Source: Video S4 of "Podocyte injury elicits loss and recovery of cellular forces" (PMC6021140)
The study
The authors measure the forces that cultured human and mouse podocytes (kidney filter cells) exert on their substrate, using elastic resonator interference stress microscopy (ERISM), in which cells sit on a soft optical microcavity coated with type IV collagen. Puromycin aminonucleoside (PAN) is used as a model of podocyte injury.

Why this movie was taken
It follows differentiated mouse podocytes after PAN was washed out and replaced with fresh differentiation medium; the PAN treatment itself is in a separate movie. Left: phase-contrast image. Right: ERISM map of vertical substrate displacement, apparently of the same field; colour scale -200 nm (black/purple) to +200 nm (yellow/white), with orange near zero. Negative values are taken to mean substrate pushed down; the total indented volume is used as a proxy for cell force. No fluorescent marker is used. The printed clock (hh:mm) runs from 00:00 to 23:00 over 139 frames, so about 10 min per frame (the methods state 30 min; unresolved). Scale bar 100 µm.

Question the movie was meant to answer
What happens to the cells and to the substrate displacement beneath them during the first day after PAN is removed, and when and where?

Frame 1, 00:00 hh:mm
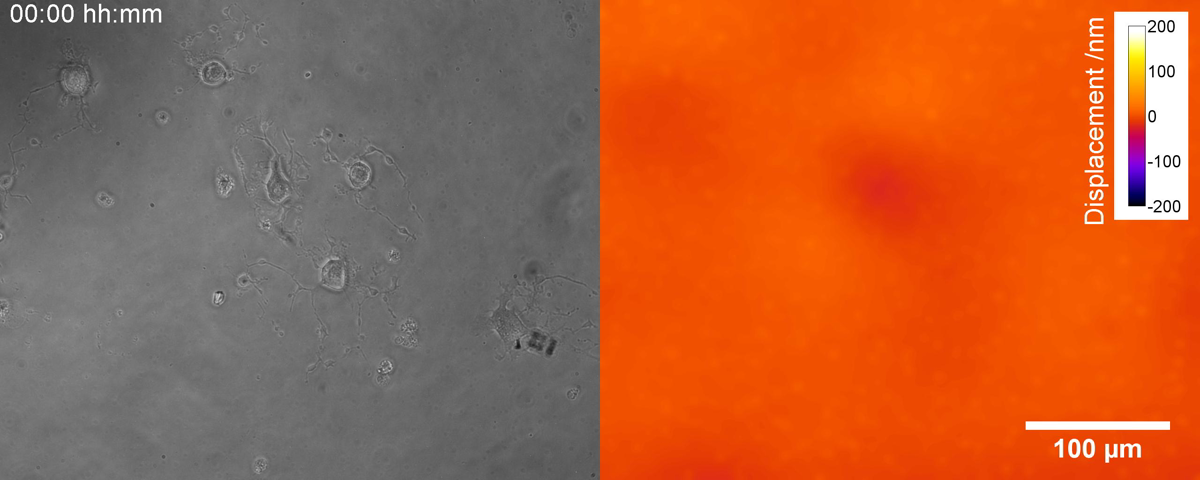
Podocytes wrap the kidney's capillaries with branching foot processes, and their actin-myosin cytoskeleton, anchored through integrins to a basement membrane rich in type IV collagen, helps them hold on against filtration pressure. Here, differentiated mouse podocytes sit on collagen IV over a soft cavity. In other mouse podocytes on such cavities, contraction pulls the substrate up near the cell's periphery and presses it down beneath the body (PMC12159891), so indentation reports how much force the cell transmits. In other work PAN weakens podocyte adhesion, disrupts the actin cytoskeleton (PMC9296604) and causes oxidative stress (PMC6944386). The experiment asks whether survivors rebuild shape, adhesion and force once the drug is gone.

At washout the cells are badly retracted. Several bodies have rounded into compact, phase-bright forms, leaving thin, branched, beaded strands that are probably collapsed processes and retraction fibres still stuck to the collagen. One cell near the dark marks remains flatter, with a ragged edge. Small granular bodies nearby are probably blebs or remnants of dead cells, though phase contrast cannot prove death.

Mechanically the field is almost silent. The only clear feature is a smooth hollow about 20 nm deep and 60 µm wide around the elongated cell, broader than its body and lacking the sharp foci of active grip. In the companion PAN-addition movie of this field the same cell made a dent over 150 nm deep, which collapsed and widened into this hollow, so it may be slow substrate recoil or weak remaining tension rather than active grip. Most cells therefore transmit little vertical force, consistent with lost adhesion, lost contractility, or both.

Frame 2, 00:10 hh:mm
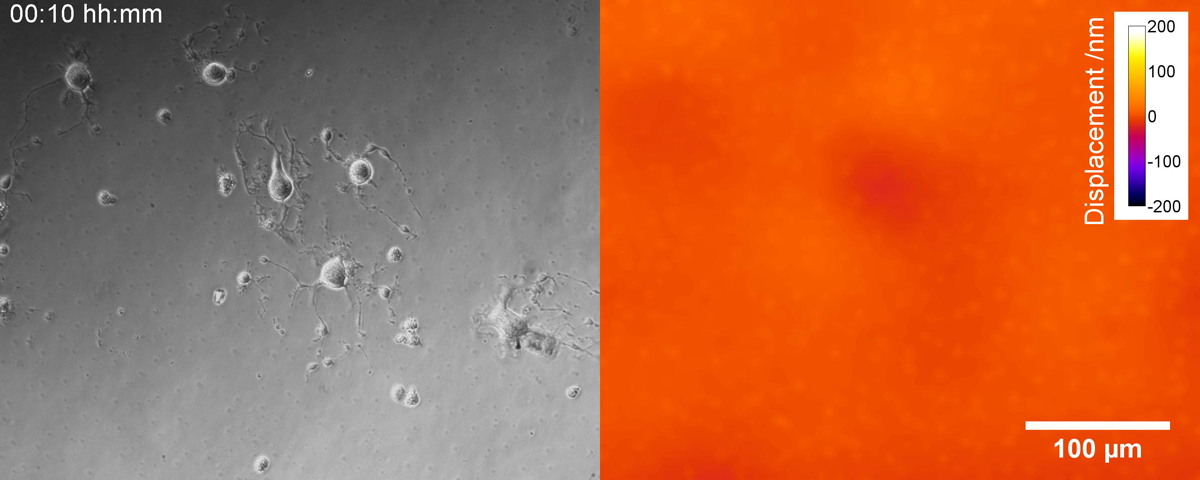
The podocytes have not measurably changed their grip in these first ten minutes. The dent beneath the elongated cell keeps its place and depth, and no new indentation appears under its neighbours. That is unsurprising, because removing PAN does not instantly restore actin bundles or integrin adhesions, and rebuilding them probably takes hours.

The cell bodies look rounder and brighter, but focus and illumination changed between frames, so this cannot be read as fresh rounding. The sharper view does show thin beaded branches radiating from several bodies, including the lower central cell. Most branches hold their positions, so they are probably still tethered to the collagen and may keep the rounded cells in place. The ragged cell near the dark marks also stays put, with its edge still frayed.

By contrast, a pair of granular bodies below the group moves about 20 µm and turns. It is probably loosely attached debris or dead cells drifting, rather than podocytes crawling.

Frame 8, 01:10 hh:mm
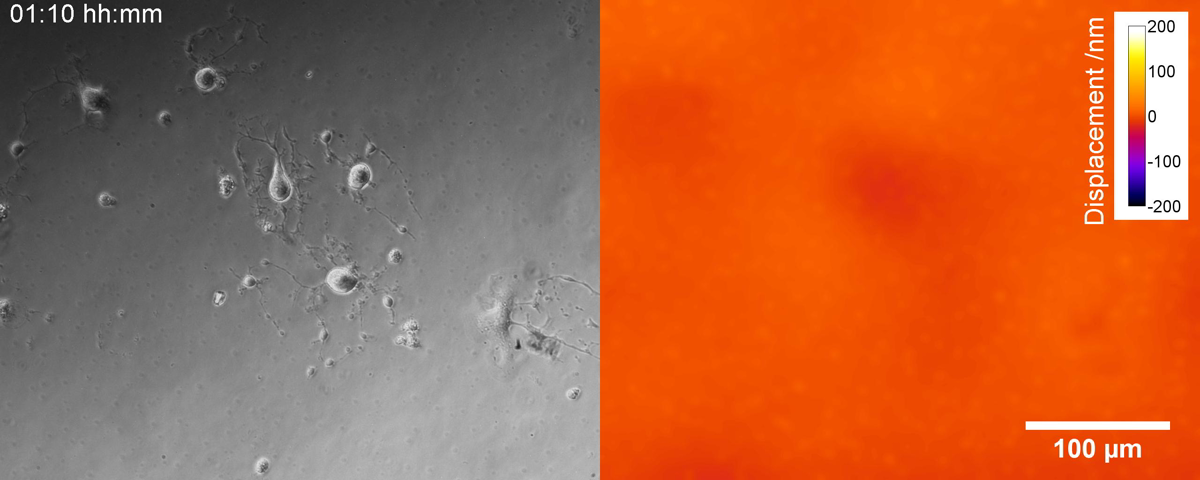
At least one surviving podocyte begins to respread within about an hour of washout. The ragged cell near the dark marks loses its compact bright centre and flattens into a broader, thin sheet, clearest from about 00:50. This probably reflects actin-driven protrusion and new integrin contacts on collagen. Small, shallow displacement features just emerge beneath it by 01:10, possibly early traction from those contacts, though they are near the noise. So I was too cautious in expecting recovery to take hours: spreading can start sooner, even though substantial force has not returned.

The upper-left cell also becomes less round and shifts nearly 20 µm toward the central group, while a small body at the left edge travels upward, by crawling or by being pulled along a strand. The lower central cell stays rounded and draws in several thin branches, so recovery is uneven. The elongated cell's dent persists, perhaps slightly shallower. The granular pair is gone by 00:20, supporting loose debris.

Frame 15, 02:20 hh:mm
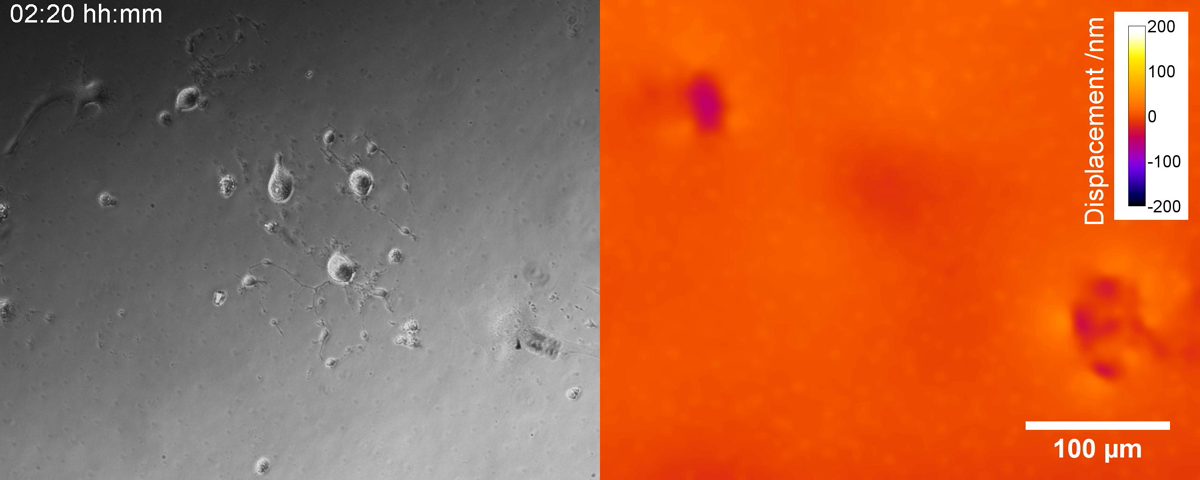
Two podocytes now regain a mechanical grip, and spreading precedes force in both. The cell near the dark marks had already flattened. From about 01:20-01:30 several separate dents deepen beneath it, the deepest reaching about 50 nm at 02:00 and then easing to about 40 nm while their total volume holds, with slightly raised substrate around them. Paired pushing and pulling suggests that myosin tension is acting through new integrin contacts, though adhesions are not labelled.

The upper-left cell follows. It loses its bright, domed body, spreads a faint thin sheet, and thickens its beaded strand into a broad process reaching the left edge. A dent under the body's inner side is just visible at 01:30 and deepens from about 30 nm at 02:00 to 55 nm at 02:20. The "small body" I described travelling along that strand is better read as a swelling of this cell's own process, since it merges into it.

The neighbouring round cell elongates and moves about 20 µm toward it without denting the substrate, so movement alone does not mean strong force. The central group stays rounded, and the old dent there fades slightly.

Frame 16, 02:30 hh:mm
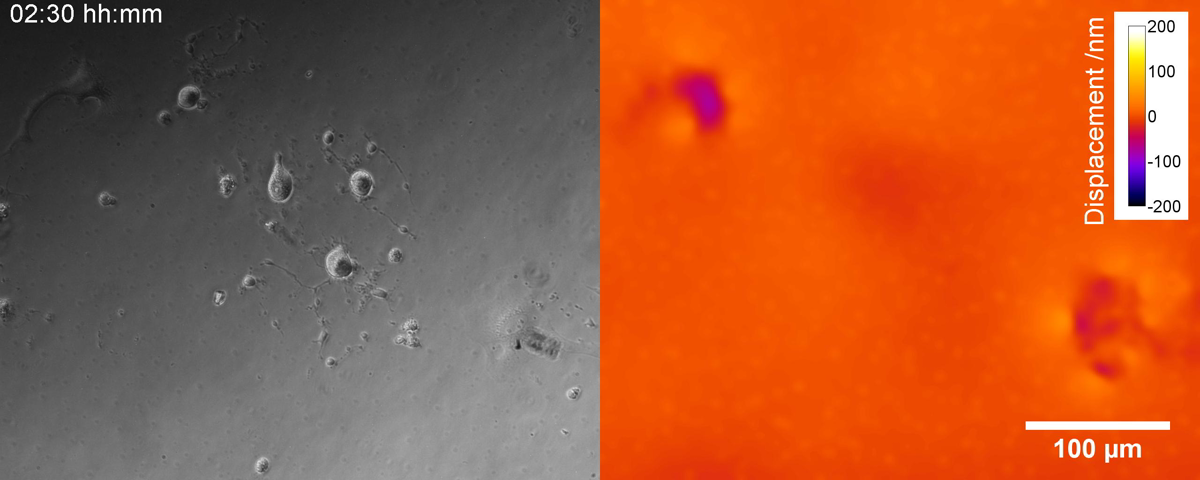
The upper-left podocyte is pressing harder and over a wider area. Within ten minutes its dent deepens from about 55 to 73 nm and its indented volume rises by about half, as the dent extends from a compact oval into a curved patch and the substrate beside its inner curve rises further. Its body looks lower and the process to the left edge stays broad, so new contacts are probably taking up myosin load that is itself increasing.

The cell near the dark marks stays thinly spread, with granules in an arc around what is probably the nucleus. Its separate dents blur together without deepening, which suggests adhesions turning over at roughly steady force.

The upper-left cell's neighbour rounds up again, still without denting the substrate, so its elongation did not lead to stable spreading. The lower central podocyte becomes more tapered and shifts only a few micrometres; it shows no new dent, and whether this is early recovery or passive recoil from a released strand is unclear. The rest of the central group stays mechanically quiet.

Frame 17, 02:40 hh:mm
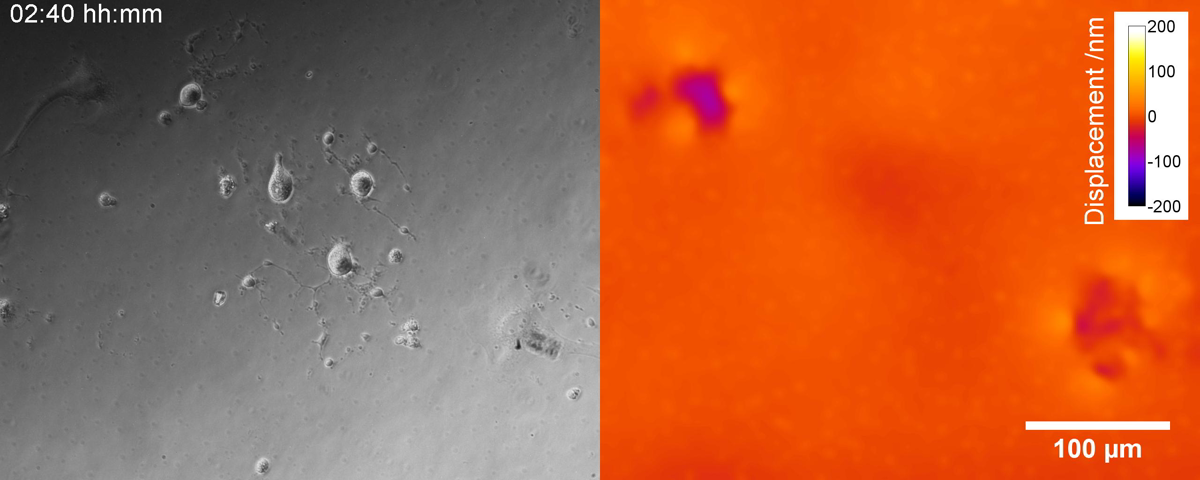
The upper-left podocyte is extending its grip from its body into its process. A second dent, only a faint smudge at 02:30, now deepens beneath the process to about 30 nm, while the main dent under the body's inner side stays the strongest, at just under 80 nm, and broadens slightly. Shallow rises border both dents. The process itself looks straighter and flatter, so it is probably becoming a load-bearing part of the cell, with actomyosin tension running between body and process through new contacts. The added dent means total force is still rising as well as being shared.

The cell near the dark marks keeps a very thin outer sheet around its granule-rich centre, and its edge seems to reach slightly farther toward the central group. Its dents shift in detail without deepening, so spreading and force remain uncoupled here.

The lower central podocyte becomes more oval, and the small body among its strands rounds slightly, yet neither indents the substrate. The central group still transmits little force.

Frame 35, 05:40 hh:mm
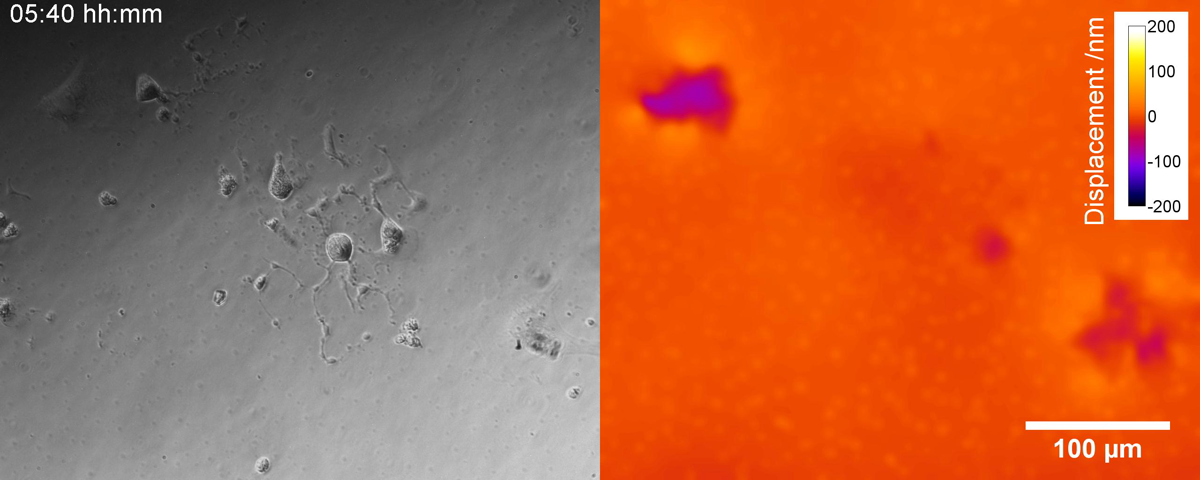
Recovery now reaches the central group. From about 03:40 its right-hand podocyte loses its round shape, moves and stretches toward the lower central cell, and then settles about 40 µm from where it began. A faint dent at 04:20-04:30 grows into a compact one beneath its flatter body, about 35 nm deep by 05:40, so spreading again precedes grip. A tiny dent also appears under a small body above it that has elongated.

The lower central podocyte makes only a faint dent, from about 04:10 to 05:10, and loses it as it rounds up again, so its new adhesions probably failed. Meanwhile its lower branches become thicker and smoother, probably refilling with cytoplasm along old tracks, although one side branch breaks off.

The upper-left podocyte draws in its long process, but does not unload that side. The outer dent deepens from about 30 to over 80 nm while the body's dent holds near 80 nm, and the two join into one broad patch by 05:40, so total indentation rises by about two thirds within a shorter cell. Its neighbour crawls about 30 µm toward it without a clear dent of its own. The cell near the dark marks still redistributes its dents at similar depth, but over a larger area, so its indented volume also nearly doubles.

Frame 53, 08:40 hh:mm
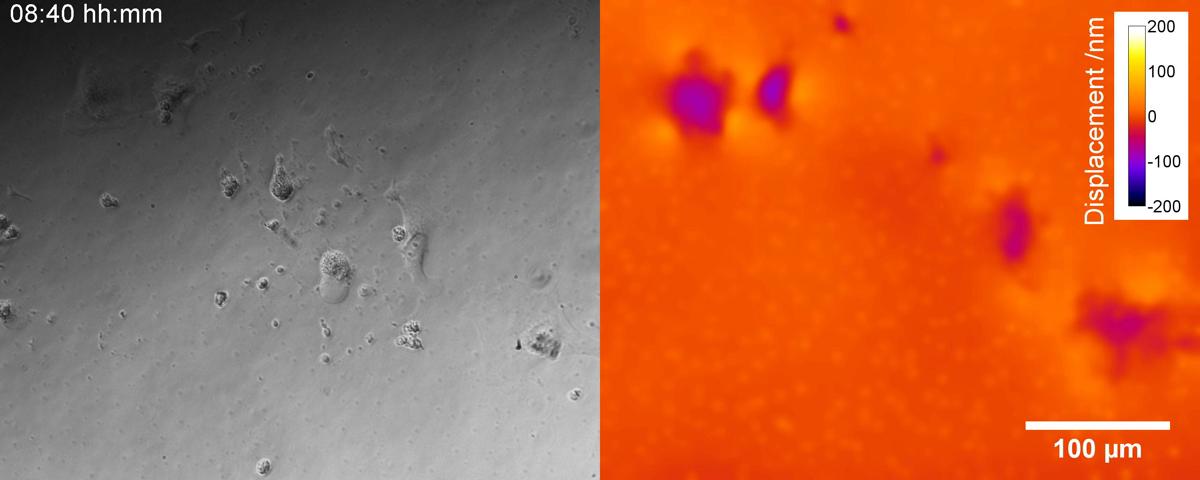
Recovery spreads to a new cell while another fails. The upper-left podocyte's neighbour, which had crawled without gripping, flattens from about 06:40. A dent appears beneath it at 07:10 and reaches about 90 nm by 08:30, again with spreading first. As the right-hand podocyte flattens from 06:20, a compact granular ball comes away at its margin while a nucleus becomes visible in the thin sheet; the ball is probably extruded material or a clinging remnant.

The upper-left podocyte finishes drawing in its process. Its dent becomes compact and peaks near 175 nm at 07:20-07:30, then falls to about 80 nm by 08:10 as the cell forms a thin sheet. Its indented volume drops by about 40% between that peak and 08:40, so it probably relaxes as well as spreading its load. The central group's right-hand podocyte does much the same: its dent deepens to about 95 nm by 07:30-07:40, then lengthens and shallows to about 55 nm as the cell becomes a flat spindle. The cell near the dark marks strengthens meanwhile, reaching about 65 nm near 07:20.

The lower central podocyte loses its strands, which break into beads from 06:40, and then bulges smoothly on one side without a dent. This is probably a large bleb, perhaps signalling death. My idea that its branches were refilling now looks wrong, or the refilling was short-lived.

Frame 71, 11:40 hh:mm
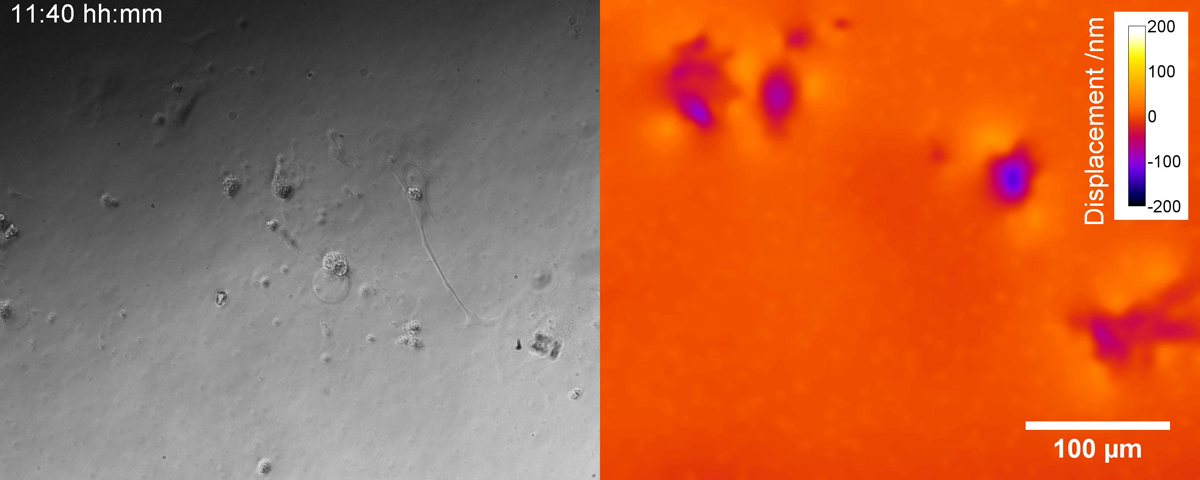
The central group's right-hand podocyte changes from a spreading cell into a polarised, strongly gripping one. From 09:10 its lower end extends toward the cell near the dark marks while its nucleus-bearing body moves the opposite way, carrying the granular ball. A faint dent near the advancing tip soon fades, and the main dent stretches into two weak foci. By 11:10 the process is a thin strand roughly 80 µm long. The lower focus then deepens, and by 11:40 the body lies over a single dent of about 120-130 nm, some 35 µm from its 08:40 position. Its indented volume triples after 10:00, so myosin tension is probably gathering under the body, leaving the process as a lightly loaded tether. My "flat spindle" was therefore a passing stage.

The upper-left podocyte concentrates its grip at one inner edge within a ragged footprint at roughly steady volume, while its neighbour's dent peaks above 100 nm near 09:40 and eases to about 70-80 nm. Beyond the neighbour, two small spread bodies on an old beaded strand make their own dents: one near the top edge reaches about 75 nm at 09:00, the other about 45 nm by 09:50, and both then weaken. No nucleus is visible in either, so they are probably cell fragments that still contract. The cell near the dark marks spreads its dents into branching arms, perhaps new protrusions.

The lower central cell's bulge balloons into a thin, clear sphere with no dent, strengthening the case for death, and from about 10:00 the elongated central cell shows a similar sphere.

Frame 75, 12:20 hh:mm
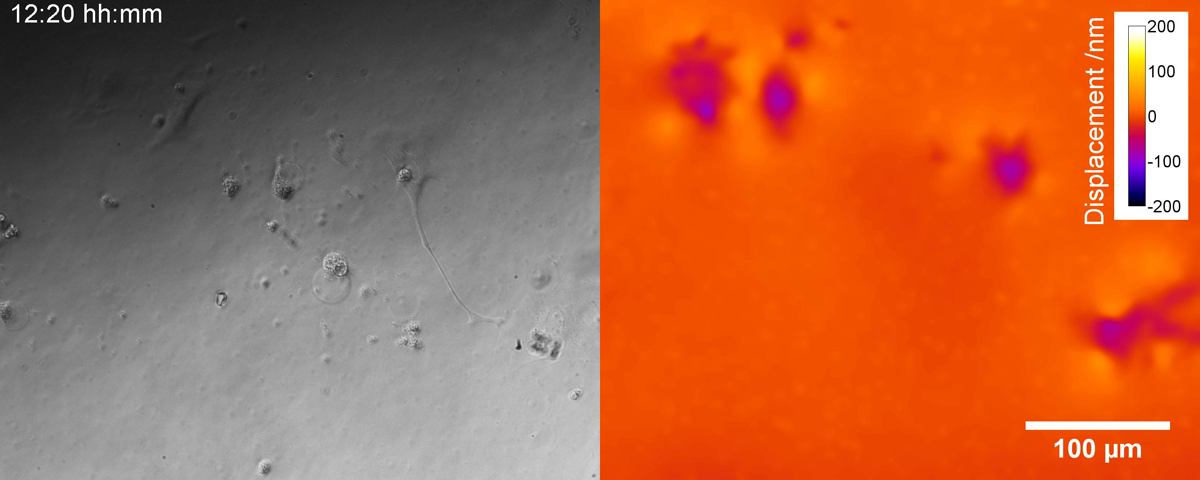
The central group's right-hand podocyte loosens the grip it had just gathered. Its dent stays near 120-130 nm until 11:50, then shallows to about 80 nm by 12:20, and the raised substrate around it also fades. Pushing and pulling weaken together and the indented volume falls by about 40%, so net force is probably falling, not just being shared. Meanwhile the granular ball on its surface is carried about 15 µm away from the long process, the dent's centre shifts about 5 µm the same way, and two short lobes grow on that leading side, probably new protrusions and contacts. Behind the body, the process broadens into a tapered base and its far end stays attached, near the cell beside the dark marks. The strong dent was therefore a transient contraction, possibly one step in a crawling cycle, not a settled state.

The upper-left podocyte first spreads its inner-edge load into a more even patch by 12:00, then begins to reload a small focus at one corner, while its neighbour's dent deepens slightly. The cell near the dark marks gathers its dents into a slightly deeper hub but keeps its arms. The lower central bulge remains, still without a dent.

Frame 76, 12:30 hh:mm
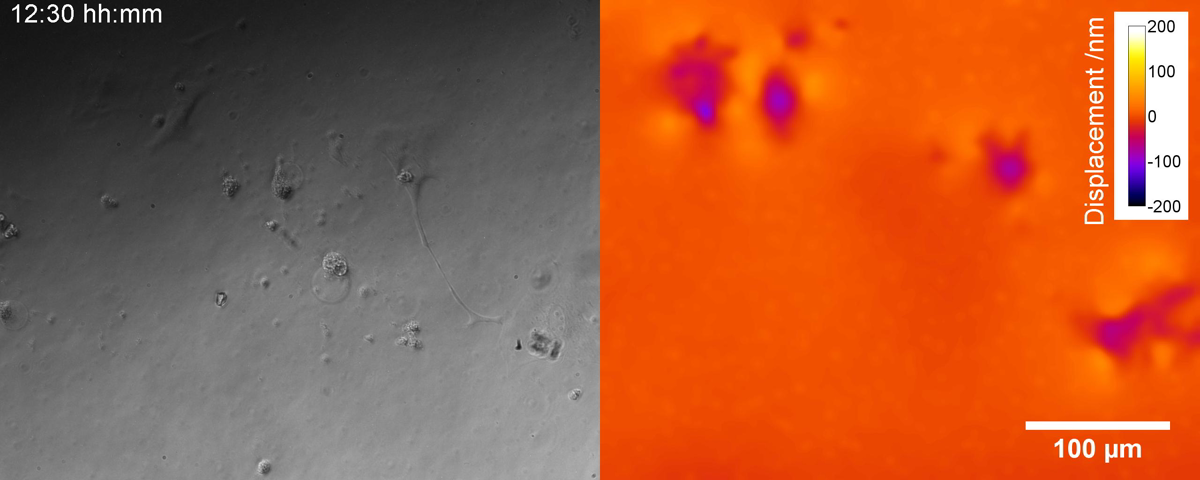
The central group's right-hand podocyte begins to lose its long process. Between 12:20 and 12:30 the far half of the shaft thins abruptly from an even strand to a thread, while the half nearer the body stays thick, so cytoplasm is probably being drawn out of the middle under tension. The forked foot remains attached near the cell beside the dark marks. Neither shaft nor foot makes a clear dent, which supports the idea of a lightly loaded tether.

The cell's main dent keeps relaxing, but more slowly than over the previous half hour, to about 75 nm, and the two short lobes on the side away from the process are a little more distinct. Faint thin extensions surround the nucleus and the granular ball beside it. Contractile load is probably easing while new contacts form at the leading side.

The cell beside the dark marks blurs its arms together slightly without clearly gaining depth, consistent with adhesion turnover. The upper-left podocyte deepens its corner focus from about 90 to 100 nm, its neighbour holds its grip, and the lower central bulge persists without a dent.

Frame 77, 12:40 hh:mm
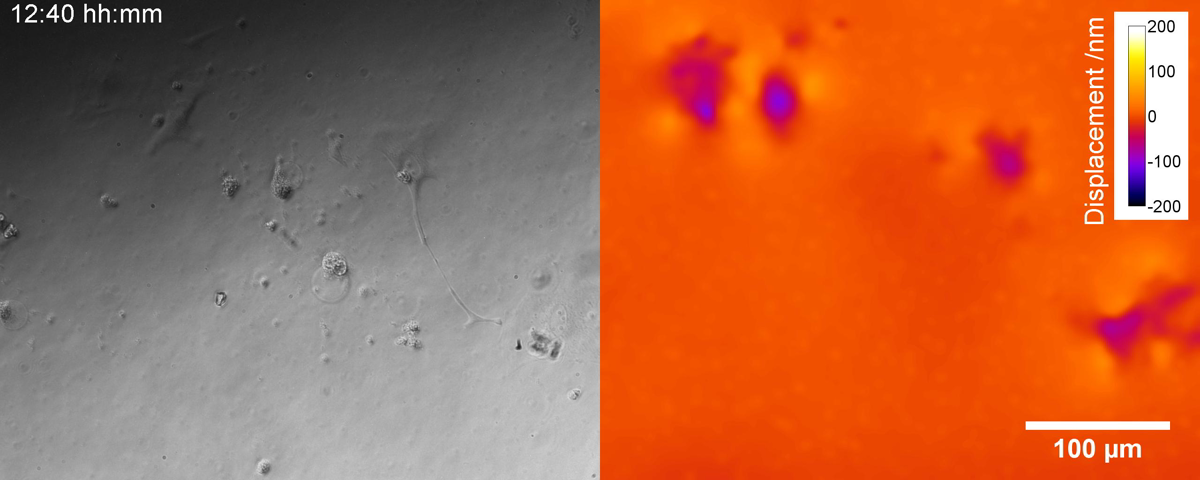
The central group's right-hand podocyte keeps redistributing its grip away from its long process. Its dent loses its deepest core, now about 65 nm, its indented volume falls slightly, and its centre moves about 5 µm away from the process as the two short lobes blur into a broader patch beneath the nuclear region. Contacts are probably being loaded on the leading side while those behind relax, so the cell is advancing its grip as it respreads.

Behind the body, a very faint dip appears beneath the thicker, proximal part of the process, but it is close to noise. The thread at mid-shaft is finer, while cytoplasm collects into a slender swelling just above the forked foot. Material is probably draining toward both anchored ends, leaving the middle weak. The foot remains attached, and one arm ends in a blunter tip, perhaps a slight withdrawal.

The cell beside the dark marks sharpens its hub and reaches a shallow dented arm toward that foot without clearly deepening, consistent with shifting adhesions. The upper-left pair is nearly unchanged, and the lower central bulge still makes no dent.

